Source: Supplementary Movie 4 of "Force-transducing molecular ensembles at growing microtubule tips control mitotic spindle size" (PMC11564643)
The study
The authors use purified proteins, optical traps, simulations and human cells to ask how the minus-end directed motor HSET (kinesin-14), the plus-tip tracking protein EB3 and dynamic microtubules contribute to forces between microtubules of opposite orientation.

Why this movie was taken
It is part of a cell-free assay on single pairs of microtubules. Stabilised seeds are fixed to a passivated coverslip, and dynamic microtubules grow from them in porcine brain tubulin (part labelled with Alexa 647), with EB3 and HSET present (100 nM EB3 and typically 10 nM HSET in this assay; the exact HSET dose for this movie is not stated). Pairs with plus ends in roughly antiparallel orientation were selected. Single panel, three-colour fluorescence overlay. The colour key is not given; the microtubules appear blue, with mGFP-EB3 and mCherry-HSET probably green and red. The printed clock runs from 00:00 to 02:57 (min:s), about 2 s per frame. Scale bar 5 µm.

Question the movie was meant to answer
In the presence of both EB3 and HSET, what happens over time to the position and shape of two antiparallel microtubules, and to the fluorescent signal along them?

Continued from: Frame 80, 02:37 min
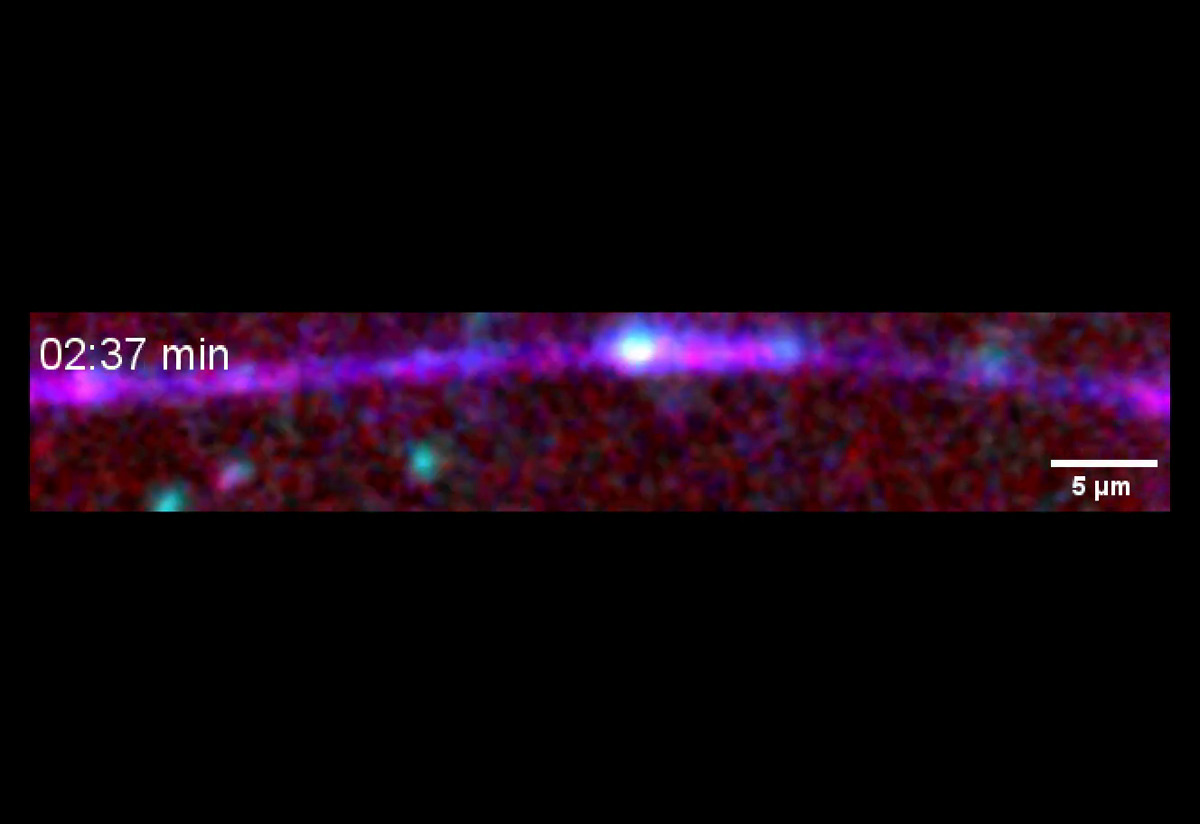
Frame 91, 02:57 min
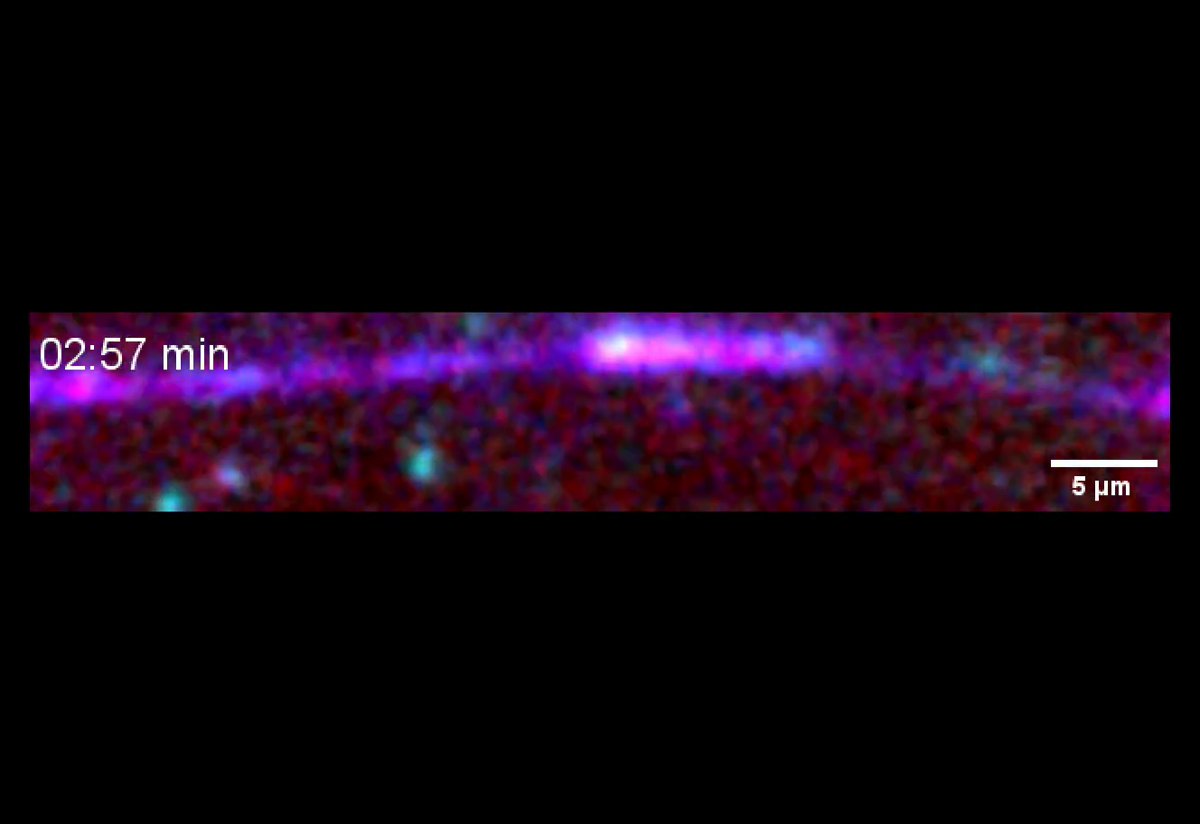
Both microtubules keep growing past each other, extending the HSET-crosslinked antiparallel overlap from about 7 to roughly 9 µm. Each tip advances about 1 µm in 20 s, near 3 µm/min and slower than the earlier 5 µm/min. The tip carrying the larger EB3 spot keeps moving steadily. Probable EB3 at the other tip brightens intermittently as it advances, consistent with a fluctuating comet.

The larger EB3 spot stays saturated until 02:50, then shrinks and by 02:57 is dimmer and shifted toward the probable HSET signal, without tip retreat. EB3 has probably dispersed or spread along the lattice, although a height change could contribute; bleaching is less likely because the coverslip spots persist. HSET signal at that tip rises over the same period, and probable HSET now fills nearly the whole overlap, densest beside that tip, perhaps because motors walking toward the partner's minus end gather there.

The outward bow reaches about 1.9–2 µm by 02:39 and then holds steady while the overlap still gains about 2 µm. The tips therefore mostly slide past their partners rather than adding further bend, and both seeds stay put, so the movie ends with a stable, bowed bundle and no visible net contraction.

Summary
Two microtubules grow toward each other from fixed seeds. EB3 marks new plus-end lattice, and HSET can bridge neighbouring filaments. From 00:00 to about 00:50, the tips grew past each other at roughly 3–5 µm/min but stayed uncaptured, their free segments swinging thermally. Between 00:54 and 00:58 they met and zippered, probably through HSET crosslinks. Probable HSET signal then concentrated in the 11–12 µm overlap, reaching about twice the sum of the two single lattices by 01:12, because motors gripping two lattices probably stay bound longer.

By 01:14, the microtubule anchored at the right had apparently undergone catastrophe. Its lattice was lost at up to 0.8 µm/s, HSET signal disappeared with the overlap, and the pair separated by 01:34–01:36. The ends met at 01:38 and stood apart at 01:40, when each tip carried its own bright EB3 body, so the shrunken microtubule had been rescued. They stayed joined from 01:42, HSET built up at the junction, and the two tips grew past each other, rebuilding an HSET-rich overlap of 9–10 µm by 02:57.

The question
The microtubules moved from about 4–6 µm apart to one aligned bundle, lost it, then rebuilt it. Probable HSET filled both overlaps (01:12, 02:57), while probable EB3 stayed mainly at tips (00:32, 01:40). The path was not pulled straight. It was almost straight at 01:06 (bow about 0.4 µm), bowed outward to 1.5–1.8 µm by 01:16–01:26, relaxed to about 1.1 µm once the overlap was lost, and bowed again to about 2 µm between 02:28 and 02:39, then held. This weakens the contraction I first expected and fits buckling under an outward push by crosslinked tips.

The movie answers partly. Capture, HSET accumulation and outward bowing are clear. The cause of the bow is not: it does not simply follow overlap length, since it first rose while the overlap was constant or shrinking and later stayed level while the overlap grew. Flow or thermal bending could contribute, and no control is shown.

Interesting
1. HSET built up where two lattices met, not wherever EB3 was dense: equally bright isolated EB3 comets (00:12–00:24, 01:32–01:36) carried almost no HSET, while the joined tips gained it from 01:42. A partner lattice may be what retains the motor at an EB3-rich tip. Confidence is moderate. Test with EB-binding-deficient HSET and unsaturated imaging of single and paired tips.

2. HSET crosslinks did not stop catastrophe or fast shrinkage, and any slowing near 01:22 was brief; yet the shrinking microtubule was rescued about where its overlap ended, near its partner's tip. HSET may hold microtubules together without stabilising them. Confidence is high for shrinkage here, low for a link between overlap end and rescue. Compare catastrophe, shrinkage and rescue in single and bundled microtubules across HSET doses.

3. A 2 µm bow over about 50 µm needs only about 0.2 µm of excess length, far less than the tips grew. Most growth therefore lengthened the overlap, so any coupling to the partner was probably weak or slipping. Confidence is moderate. Track lattice speckles and measure force with an optical trap, with and without EB3 or growth.

